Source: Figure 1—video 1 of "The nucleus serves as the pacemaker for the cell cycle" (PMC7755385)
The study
The authors spread cycling cytoplasmic extract from Xenopus laevis eggs in thin layers, film it through repeated cell cycles, and ask where in the extract mitosis begins. Different samples receive different added components.

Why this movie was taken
It is part of the basic description of the system. The extract was supplemented with a low concentration of demembranated sperm (under 10 per mm²), which supply chromatin and centrosomes. About 3 µl of extract lies in one well of a 96-well plate under mineral oil, as a layer about 200 µm thick. Red is SiR-tubulin, brighter when bound to microtubules (microtubule signal is high in interphase, low in mitosis). Green is NLS-mCherry, which accumulates in nuclei with an intact envelope and disperses when the envelope breaks down. Single panel showing the round well, imaged with a 5x objective on an epifluorescence microscope; images were stitched, so the straight dark lines crossing the well are probably seams. The printed clock runs from 1.3 to 901.3 min, with distinct frames about 2 min apart. No scale bar.

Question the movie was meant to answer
How do microtubules and nuclei change over successive cell cycles, and where and how do changes in the microtubule signal start and move across the well?

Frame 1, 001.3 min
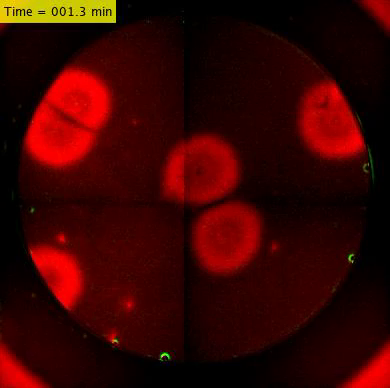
This well holds undiluted egg cytoplasm without cells. It supplies the cyclin-Cdk1 oscillator, tubulin, membranes and nuclear proteins, while the sparse sperm supply chromatin and centrosomes. In cycling extracts, cyclin builds up through interphase until Cdk1 switches on, which dissolves nuclear envelopes and shortens microtubules; cyclin destruction then resets the cycle. Because Cdk1 activation feeds back on itself, mitosis can spread between neighbouring regions of cytoplasm as a wave. The experiment asks where such waves begin and whether nuclei or centrosomes set that place.

The extract appears to be in interphase, with asters that have not yet filled the cytoplasm; a single frame cannot say how far through interphase it is. Six large asters, probably centred on sperm centrosomes, stand out by their SiR-tubulin signal, while the cytoplasm between them remains dim and mostly unfilled. A companion extract without sperm shows no such asters in its first interphase, which supports that origin. Their peripheries are brighter than their centres, so microtubules are dense far from the middle, which fits the known nucleation of new microtubules within growing asters. Two asters near the well wall have met along a narrow microtubule-poor boundary, and the central pair is separated by a similar gap, although a seam runs close by. Several small foci are probably younger or weaker asters. No aster contains a clear NLS-mCherry spot, so import-competent nuclei have not yet formed or filled detectably.

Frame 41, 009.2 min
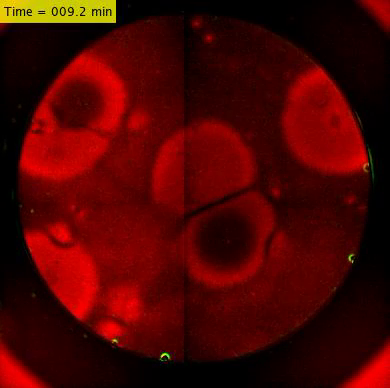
Two asters are losing microtubules from the centre outward while their edges still grow, as expected if mitosis begins around each core and spreads as a Cdk1 wave. In the lower central aster a small SiR-tubulin-poor core appears by about 4 min, and in the upper of the wall pair by about 6 min; both open into wide holes. If the extract volume makes the well about 4.4 mm across, the lower hole's front moves at roughly 50-55 µm/min and both aster edges at about 25, so the front is catching up. That is close to the 60 µm/min of mitotic waves in other cycling extracts [PMC11237086]. It favours a spreading signal over simple dilution, though outward clearing by contraction remains possible without a cyclin or Cdk1 readout.

The other large asters keep filled interiors and expand, so the neighbouring cytoplasm has not yet entered mitosis. Microtubule-poor boundaries lengthen where asters press together. Small foci have grown, new ones have appeared, and the cytoplasm between has brightened, so microtubules are still assembling there. A faint SiR-tubulin speck marks the middle of the lower hole, so a small microtubule structure survives or has formed there. No NLS-mCherry-filled nucleus marks either core, so whether nucleus or centrosome sets the origin stays open.

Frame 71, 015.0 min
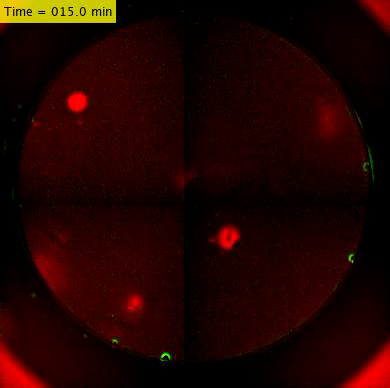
Nearly the whole well has entered mitosis, most of it almost together, and the two cores where it began are already returning to interphase. Between about 10 and 14 min SiR-tubulin falls throughout the well, including cytoplasm more than 2 mm from the lower core, with only a minute or two between near and far. A front moving at about 50 µm/min since 4 min would have covered only some 500 µm. The distant cytoplasm therefore probably reached its own Cdk1 threshold rather than being triggered from the cores. Other cycling extracts also enter their first mitosis almost synchronously before ordered waves develop [PMC11237086].

Close to the cores the fronts still show. The upper central aster lost its lower side first, next to its cleared neighbour. The right and lower-left wall asters shrank from their open sides toward the wall, leaving only remnants. Loss from the outside inward argues against outward contraction as the main cause there.

In the lower core a faint SiR-tubulin focus, present since about 9-10 min, had brightened by 13.5 min, when the upper core had one too; both then expanded. They are probably new asters assembling as cyclin destruction lowers Cdk1 activity, so the first sites to enter mitosis also leave first. The lower one now has a hollow centre. A third focus at the lower left could be a remnant or a new aster. No NLS-mCherry-filled nucleus is visible, so the cue at these sites remains unidentified.

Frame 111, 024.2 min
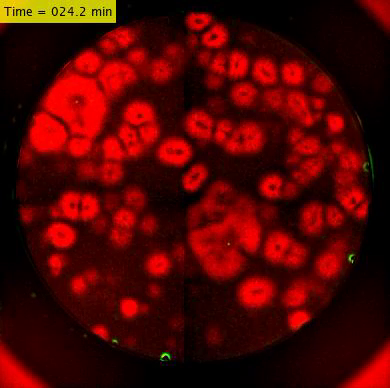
Mitosis has ended across the well, and the extract is rebuilding interphase microtubules. The last SiR-tubulin remnants vanish by about 16 min, so the lower-left focus was probably a remnant rather than a new aster. By 19 min foci dot the upper and right cytoplasm, most of the lower left following 1-2 min later. They appear far beyond the two founding asters, whose rims advance at only roughly 30-40 µm/min by my estimate, so they nucleate locally as Cdk1 falls. Sperm are not needed for this: a companion extract without sperm forms very similar foci, hollow cores and close pairs after its first mitosis. Asters without centrosomes are also known to form in nucleus-free regions of egg extract that contains sperm [PMC12516129]. Many foci here come in close pairs or have twin hollow cores, which could mean separated centrosomes or simply neighbouring self-organized centres.

Asters now press together along microtubule-poor boundaries, well established in other extracts as antiparallel-overlap zones.

From about 20 min, each founding aster carries a small central spot with NLS-mCherry signal, probably an early importing nucleus. Both original mitotic sites thus seem to contain nuclei and lead this cycle too, but whether nuclei cause that lead remains unproven.

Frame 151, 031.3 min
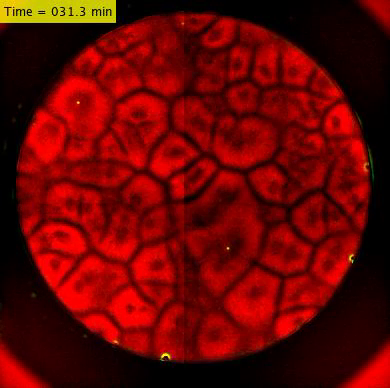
The extract has divided itself into cell-like compartments, completing its interphase layout. Asters kept expanding into free cytoplasm, the lower-left ones at roughly 25 µm/min by my estimate, and stopped where they met neighbours. By about 30 min the last gaps, in the lower part of the well, had become narrow microtubule-poor boundaries. In other extracts such zones recruit proteins that block microtubule growth and disassemble antiparallel overlaps, which probably explains why the polygons hold their borders. Some compartments enclose paired hollow cores, consistent with two organizing centres, whether or not they are centrosomes, sharing one territory.

From about 26-28 min, SiR-tubulin dims in a widening zone around the nucleus of each founding aster. Their NLS-mCherry spots stay compact, so these envelopes still appear intact. The dimming could be an early local effect of rising Cdk1, or simply microtubules redistributing outward, since many asters without a visible nucleus also have dim centres. No clearing front has spread between compartments yet.

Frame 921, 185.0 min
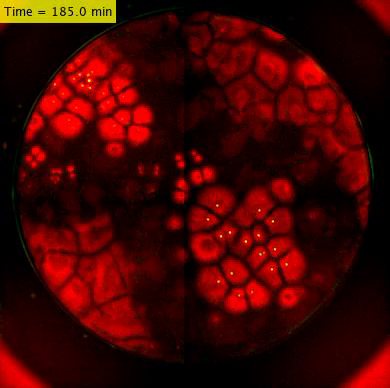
The extract now cycles as two proliferating nuclear clusters that lead their surroundings. The second mitosis began at both founding sites at about 40-47 min and crossed the well at roughly 65 µm/min, finishing by about 69 min, so the near-synchrony of the first mitosis has given way to ordered waves. The lower founding nucleus has since become 16 through four doublings, 28-33 min apart. The last is visible: most of about eight nuclei lose NLS-mCherry by 168 min while their compartments still hold many microtubules, which clear by about 173. Paired SiR-tubulin foci follow by about 175, and daughters import NLS-mCherry by 181-185. Envelopes therefore open with, or slightly before, the local loss of microtubules. Cyclin turnover, duplication of microtubule-organizing centres and chromosome segregation appear to remain coupled.

The upper-left founding cluster behaves similarly, strengthening the link between nuclei and early mitosis. But small midline clusters keep bright nuclei until about 176 min, entering later, so having nuclei doesn't guarantee leading.

Mitosis still spreads outward, at roughly 70 µm/min, leaving a microtubule-poor band around the re-formed asters. The upper-right and lower-left regions remain in interphase 15 min after the lower cluster cleared, which that speed explains by distance alone. It is near the 60 µm/min reported for other cycling extracts [PMC11237086]. Those regions lack visible nuclei yet still cycle, as does a companion extract without sperm, so the cytoplasm oscillates without detectable nuclei.

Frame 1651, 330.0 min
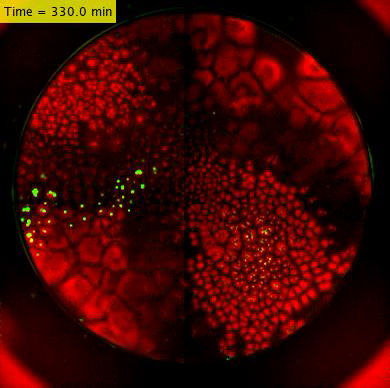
Two nuclear clusters have become dense fields that time mitosis for the well. The lower one has gone from 16 to roughly 250 compartments, about half of what five doublings would give. It kept doubling to about 65 nuclei by 250 min, but held only about 180 by 310, so multiplication is slowing. Some core nuclei are unusually large, so failed segregation or fusion could account for the shortfall. Nucleus-poor cytoplasm at the upper right and lower left keeps large asters.

In the latest cycle, microtubules clear from the lower core by about 316 min, the upper-left core following about 2-3 min later, and both zones widen. Nuclei left in the newly cleared cytoplasm still hold NLS-mCherry, losing it about 2.5 min after their local microtubules. In the early cycles the two coincided or the nuclei went first, so a fixed difference in Cdk1 thresholds is not a sufficient explanation; enlarged nuclei may open later or empty more slowly. By 330 min the lower core is importing again, while nuclei in the left-hand band between the clusters remain intact. Having nuclei therefore still doesn't guarantee leading.

The 301 and 330 min states nearly match, so the period remains about 29 min and the delays are stable. Distant cytoplasm clears around 305-316 min, probably completing the previous wave.

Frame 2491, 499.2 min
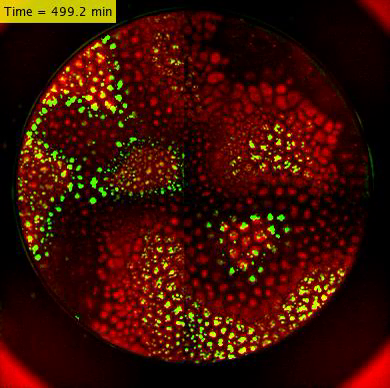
Nuclei now occupy most of the well, and several mitotic centres compete to time it. In the latest cycle, microtubules clear first by the lower wall (about 473 min), then in the upper-right nuclear field around 476-479 min, near the top by about 483, and by 490 min in a left-hand patch. Each lies in nucleus-bearing cytoplasm, while the large, mostly nucleus-free asters at the upper right and lower left clear later as fronts arrive, supporting nuclei as pacemakers.

The old lower core has lost its lead: its nuclei import late, from about 476 min, and by 499 min form a shrinking island encircled by mitosis. Its period has lengthened to about 40-45 min, while the lower wall, top and nucleus-poor flanks still cycle in 31-35 min. A region that runs slower each cycle must eventually be overtaken. NLS-mCherry-bright nuclei in microtubule-poor cytoplasm rim the fronts, and nuclei now empty about 4 min after their local microtubules clear.

Slowing is thus greatest where large nuclei have been dense the longest. Extra DNA or nuclei could be lengthening the cycle; other extracts with more sperm nuclei also cycle more slowly [PMC7314552]. Core nuclei are lobed and more widely spaced than the compartments at 330 min, suggesting failed segregation or fusion now limits multiplication.

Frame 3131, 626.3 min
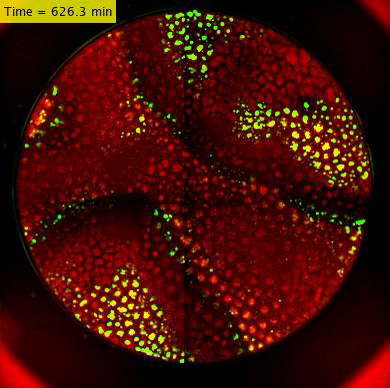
Ordered travelling waves now carry mitosis across the well, led mainly by the upper-right and lower-left cytoplasm. These regions cycle every 38-40 min, while the old lower core and upper left need 50-57 min, so the faster cytoplasm sets the time. The lower left was mostly nucleus-free and late at 499 min. It now holds large nuclei, so gaining nuclei and gaining the lead went together, though this remains a correlation.

In the upper right, microtubules are cleared by about 596-598 min, asters return by about 601-604, and daughter nuclei import NLS-mCherry from about 609. The front meanwhile consumes the nuclear band below at roughly 20 µm/min by my estimate. Waves ran at about 70 µm/min or more until past 415 min and have slowed to a third of that, probably because Cdk1 activation has become more sluggish. Other extracts also combine lengthening periods with slowing waves [PMC7314552]. Brighter, larger nuclei lie at the front and small, dim ones farther ahead, as expected if interphase age is graded across the band.

The upper-left field shrinks to a wall remnant, a late follower despite its nuclei. At 626 min the newly filled nuclei at the top still sit mainly among interphase asters, although a seam dims the signal beside them; the next mitosis there has at most just begun. Large, lobed nuclei still suggest faulty segregation.

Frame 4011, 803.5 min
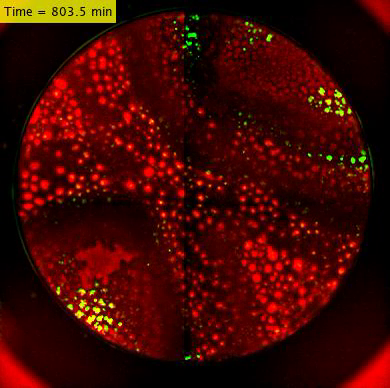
The extract is losing its coordinated cycle: across the left, centre and lower right, microtubules now sit in bright, compact bodies separated by dark gaps, instead of asters that fill the space. The upper-left and lower-right regions last cleared fully at about 720-735 min and have not done so since, although their previous periods were about 50-60 min. That suggests slowing or arrest in interphase. From about 785 min small NLS-mCherry spots appear inside many of these bodies, so they probably surround chromatin that has begun to import. Ageing and energy depletion are possible causes, and a very long period is not yet excluded.

The upper right still cycles: compact asters spread back from the wall after about 773 min and nuclei import NLS-mCherry from about 785. The front consumes the older nuclear band at roughly 20 µm/min, unchanged from 626 min by my estimate. The lower left cleared at about 740-755 min and also re-imports, but both groups have far fewer nuclei than at 626 min, and the lower-left front advances little toward the compact bodies. Beside those nuclei, a microtubule sheet condenses into a ragged patch, probably pulled together by motors.

The top nuclei disappear progressively through 803 min, so envelopes still break down there, late. Continued cycling and the largest, brightest nuclei remain associated, without proof of cause.

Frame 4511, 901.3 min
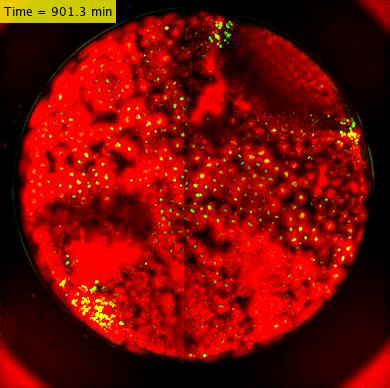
The oscillator has probably stalled in an interphase-like state across the well. The last clearing visible was in the upper right: from about 838 to 860 min microtubules cleared near the wall, nuclei at the front lost NLS-mCherry, and the front then stopped short of the compact bodies. This came about 80 min after that region's previous mitosis, against 51 min for the cycle before, so the oscillator slowed before it stopped. SiR-tubulin then recovered along that wall, without the usual space-filling asters.

From about 873 to 901 min no clearing front moves, most nuclei hold their positions and NLS-mCherry, and SiR-tubulin brightens steadily as compact bodies swell and merge. At the former 20 µm/min, a front would have covered over 500 µm. The few remaining large nuclei at the upper right and top dwindle slightly, while microtubules increase around them.

Many more bodies now contain a small importing nucleus. Import and microtubule growth both need GTP, so complete energy depletion is unlikely; insufficient cyclin synthesis could explain the stall. SiR-tubulin, a taxane-based probe, may also stabilize microtubules, although display saturation exaggerates the brightening.

The lower-left patch has enlarged and a second lies below the top nuclei, each beside microtubule-poor cytoplasm, consistent with motor-driven gathering. Nuclei alone therefore cannot sustain mitotic waves.

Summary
The extract behaves as an undivided cytoplasm in which a cyclin-Cdk1 oscillator, known from other work, alternately assembles and clears microtubules. Mitosis began in two aster cores at about 4-6 min and spread locally at about 50 µm/min, but the rest of the well cleared almost together by 10-14 min. By 20-31 min both founding asters held a visible nucleus and asters tiled the well. From the second mitosis (40-69 min) ordered waves crossed at roughly 65-80 µm/min. The next cycle took about 38 min at the founding cores and 54 min in distant cytoplasm, then periods settled near 29 min. The lower founding nucleus became 16 by 185 min, as four doublings predict, but its field held only about 250 compartments at 330 min. From about 470 min several centres competed, and by 626 min fronts moved at about 20 µm/min from the upper right and lower left. The lower left last cleared near 750 min, after about 22 mitoses, and the upper right near 855 min. By 873-901 min no fronts moved, and the well had probably stalled in an interphase-like state.

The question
The movie answers this clearly as description, partly as mechanism. Each cycle, microtubules clear, nuclei lose NLS-mCherry, asters regrow and daughters import. After the near-synchronous first mitosis, clearing starts locally, crosses compartment borders and spreads outward (40-69 and 168-194 min). Origins usually lie among nuclei (316, 473-499 and 596-626 min). In the lower-left kymograph, fronts first reach the wall last; later the wall leads, around when bright nuclei appear there. That supports nuclei as pacemakers, as reported in other extracts [PMC7314552]. However, midline clusters at 176 min and the upper-left remnant at 626 min lagged despite having nuclei, and the crowded lower core lost its lead once its period stretched to 40-45 min. A companion extract without sperm also tiles into asters and makes waves, so nuclei bias the origin rather than being required. Nuclei and centrosomes are not separated here; cause needs the other samples and a Cdk1 reporter.

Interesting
1. The cycle is long at first, steady near 29 min, then lengthens while waves slow to about a third. The sperm-free extract also has a long first cycle (about 67 min, then 40-50), so that probably belongs to the cytoplasm. The late lengthening might reflect failing cyclin synthesis, energy supply or extra DNA. I am confident of the timing, not the cause. Measuring cyclin and inhibitory Cdk1 phosphorylation, or adding cyclin mRNA late, would test this.

2. The order of events shifts. Nuclei lose NLS-mCherry with or before local microtubule clearing until about 200 min, then progressively later: about 2.5 min after at 310, 4 at 470 and 6 by 640. I am fairly sure of the trend. A fixed difference in Cdk1 thresholds would not produce it; bigger nuclei emptying slowly, or sluggish Cdk1 activation, might. A Cdk1 FRET sensor with an envelope marker would test this.

3. Nuclei become large and lobed after about 300 min as doubling falters, and late microtubules condense into patches. Segregation might be failing, and motors might gather microtubules; both are guesses. SiR-tubulin, a taxane-based probe, could contribute. Chromatin imaging, lower probe doses, another tubulin label and dynein inhibition would separate these possibilities.

